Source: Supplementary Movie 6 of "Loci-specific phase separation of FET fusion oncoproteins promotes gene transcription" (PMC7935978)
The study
The authors use DNA Curtains, a cell-free single-molecule assay imaged by TIRF microscopy, to study FET fusion oncoproteins on DNA and their relation to transcription. Lambda DNA molecules are tethered by one end to a lipid bilayer, lined up at nanofabricated barriers and stretched by buffer flow. With flow off, DNA and anything bound to it retract towards the barriers; signals stuck to the surface do not move.

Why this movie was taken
It is a test of the transcription assay itself, and no fusion protein is described for it. The Lambda DNA carries one T7 promoter followed by six MS2 binding sequences. It was incubated with T7 RNA polymerase and 5 mM unlabelled NTPs (the protocol being repeated used 37 °C for 20 min), then MS2-3×Flag protein labelled with quantum dot 705 was injected. Single overlay panel: green, DNA stained with YOYO-1; magenta, quantum dot-labelled MS2, the intended probe for RNA containing MS2 sites. Frame interval, scale and flow timing are not given.

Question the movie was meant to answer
Is labelled MS2 signal found on the DNA molecules after the transcription reaction, and if so, where and how much?

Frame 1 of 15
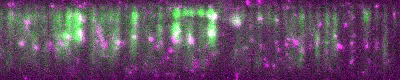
Each lambda DNA molecule here is a transcription template, anchored to the lipid bilayer by one end and extended by flow away from the barrier. T7 RNA polymerase, a single-subunit enzyme, should start at the one promoter and copy the six MS2 sequences into RNA hairpins, which the MS2 coat protein recognises. A transcript can be seen on DNA only while it stays attached, normally through an elongating or stalled polymerase; released RNA would diffuse or wash away. The test is therefore whether quantum dot-MS2 is retained on the templates, and where.

The reaction and probe injection precede this view, so it shows an outcome rather than synthesis starting. The DNA is mostly extended, with YOYO-1 marking parallel strands; a few much brighter stretches are probably several molecules lying together. MS2 puncta overlap a number of strands, many roughly midway along them, which hints at a preferred site such as the transcribed region. Other puncta lie between strands or beyond the barrier, so some probe is probably stuck to the surface.

Overlap in one frame cannot separate RNA-bound MS2 from probe stuck to DNA, polymerase or the surface beneath. Retraction together with DNA when flow stops would exclude surface sticking, but would not by itself prove RNA.

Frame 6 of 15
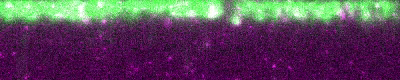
The lambda DNA molecules have recoiled, as expected when flow stops: without drag, each tethered polymer springs back entropically into a coil. The separate YOYO-1 strands have become one bright band lying across the barrier line, because the same stained DNA is now packed into a much shorter length. The collapse itself falls between views, so its speed cannot be read.

Almost all MS2 puncta in the part-way row have left those positions, and MS2 patches now sit in the band. A general MS2-channel haze follows YOYO-1 brightness, so some of it is probably dye bleed-through, but the patches stand out from it and lie mostly on the same strands that carried the brighter puncta. This favours probe physically carried by DNA rather than stuck to the surface. Faint puncta left beyond the band, mostly where the distal DNA had been, are probably surface-bound, as is the bright spot by the gap in the band, which has barely moved.

The band is too crowded to match puncta individually, so some quantum dots may instead have detached, blinked or left the evanescent field. Co-retraction also cannot distinguish MS2 on tethered RNA from MS2 bound to DNA or polymerase.

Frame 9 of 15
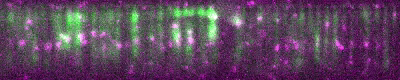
The lambda DNA molecules have stretched out again, as expected when flow resumes and drag overcomes their entropic recoil. The packed band has resolved into separate YOYO-1 strands, although a bright, bracket-shaped group near the middle is probably several entangled molecules.

MS2 has moved out with the DNA: puncta are again on or beside many strands, with a good share in a loose row part-way along them. Their return argues that much of the signal missing at recoil had been carried into the band rather than permanently lost, and that the attachment survived collapse and re-stretching. A recurring distance from the tether suggests a preferred DNA site, consistent with transcripts held near the T7 cassette, perhaps by stalled polymerase; MS2 held by polymerase or DNA there remains possible.

Occupancy is uneven: some strands lack a clear punctum, and others carry puncta at different heights. The spot by the former gap has stayed put through recoil and re-extension, supporting surface attachment. Where YOYO-1 is faint, puncta cannot be confidently assigned to DNA.

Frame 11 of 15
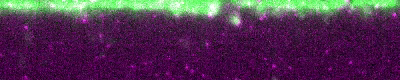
The lambda DNA molecules have recoiled a second time, as expected if flow stopped again, and the MS2 row has gone with them. The YOYO-1 band lies further back across the barrier line than in the first recoil, and part of it is now cut off by the edge of the view, while the fixed spot by the gap has not moved. The DNA, rather than the field, has therefore shifted; lipid-held ends may have drifted upstream once flow no longer pressed them to the barrier, or recoil may be more complete.

The legs of the bracket-shaped group have collapsed, so that DNA was free to recoil rather than glued along its length to the bilayer. Its crossbar cannot be judged: the band bulges just there, so this segment may have stayed at the barrier.

Most bright puncta on the extended strands, including the cluster near the ends of the thick bundle, have left their positions, while MS2 signal overlaps patches of the band. A repeated loss in step with recoil makes chance blinking or detachment a poor explanation for most of it, and strengthens the case that the probe is held on DNA. Most of the few puncta still visible beyond the band were also there in the first recoil, and are probably surface-bound. The fixed spot by the gap also carries YOYO-1 signal, so it may be stuck DNA with probe.

The repeat tests attachment, not identity: without a no-NTP or no-polymerase control here, RNA remains an inference.

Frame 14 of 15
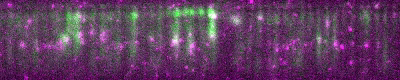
The lambda DNA molecules have been stretched out a second time, presumably by restored flow, and MS2 has again travelled with them. YOYO-1 strands re-emerge from the band about a fifth dimmer than at the start, probably through bleaching or dye loss, yet MS2 puncta reappear in a loose row at the same distance from the tether, often somewhat beyond the middle of the visible strands. The probe has thus stayed attached through two collapses, and the recurring row argues against random sticking along DNA. It fits RNA held near the T7 cassette by polymerase or by pairing back to the template as an R-loop, though a polymerase- or DNA-bound probe at that site would behave alike.

The thicker DNA bundles carry some of the brightest MS2 clusters, probably because they pool several templates, but some thin strands carry equally bright puncta. The bracket-shaped group has re-formed with its crossbar in the same place, suggesting its molecules are stably joined or held together at the barrier. One leg has lost the punctum it carried close to the crossbar in the previous extension and now carries MS2 at the level of the row, so DNA in the bundle probably refolds between extensions.

Labelling remains uneven, with some puncta nearer the barrier. The spot by the former gap and several distal puncta have not moved through the cycle, marking a surface-bound background.

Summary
Lambda DNA molecules, each tethered at one end, act as flow-stretched templates. T7 RNA polymerase should start at one promoter and copy six MS2 sites into RNA hairpins that quantum dot-MS2 can bind. Synthesis preceded the movie, so the frames test whether the probe stays on DNA. Times are frame numbers, because no interval is given; the file holds six views, each repeated for two or three frames, so the speed of recoil cannot be read.

In frame 1 the DNA is mostly extended, with MS2 puncta on many strands, often in a loose row part-way along. By frame 6 the DNA has recoiled entropically into a band across the barrier line, as expected without flow, and most MS2 has left its extended positions. By frame 9 strands and row are back. By frame 11 both have collapsed again, with the band lying further back than before, and by frame 14 both have returned, the YOYO-1 about a fifth dimmer than at the start. Most DNA-associated MS2 therefore moves with DNA and survives two collapses. A minority of puncta, mostly distal, and one spot carrying both signals near a gap in the band, stay put and are probably surface-bound.

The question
Yes: labelled MS2 is found on many DNA molecules. It lies mainly in a loose row somewhat beyond the middle of the visible strands (frames 1, 9 and 14), with fewer puncta nearer the barrier and bright clusters on thick bundles and some thin strands. Its departure with DNA in frames 6 and 11 separates it from surface-bound probe. The same group has placed other inserts in the second half of lambda DNA (PMC10195810), which would suit the row, but where this cassette lies is not shown.

"How much" is answered only roughly. About 30 to 40 spots are detected in the row zone at each extension, and only one to four of these positions still hold a spot during recoil, so nearly all of the row is carried by DNA. Roughly half or more of the distal spots do persist. Many strands carry a punctum or a few and some lack a clear one; crowding, faint YOYO-1 and bleed-through of the DNA dye prevent a reliable count per molecule.

The movie answers presence and location fairly clearly, but amount only partly. That the signal is RNA is inferred, since no control without NTPs or polymerase is shown. Elsewhere, labelled T7 transcripts have been seen on lambda DNA in curtains (PMC10783495).

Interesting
1. The MS2 row shows no measurable advance along DNA between frames 1, 9 and 14. If this is RNA, its polymerases may be stalled or out of NTPs near the cassette, or the RNA may be held there by an R-loop, since active enzymes should spread downstream. Confidence is high for the position, low for the cause. Test by labelling polymerase, mapping the cassette, adding NTPs during imaging, and treating with RNase H or proteinase.

2. Some strands carry puncta nearer the barrier than the row, and they are not all alike: at least one leaves at each recoil and returns, so it rides on DNA, while another holds its place throughout and may be stuck. The mobile ones could be transcripts from off-promoter starts, probe bound to DNA, or row sites displaced by entanglement. Confidence is low. Test with promoter-less or MS2-less DNA, and at lower density.

3. The bracket-shaped DNA group re-forms after each recoil with its crossbar in the same place along the barrier. Its legs collapse with the other DNA, but the band hides the crossbar, which may never have left. Its molecules may be entangled, joined or caught at the barrier; bridging by RNA or protein is speculative. Confidence is high that it recurs, low on cause. Test with RNase or protease, and with DNA that has not been transcribed.

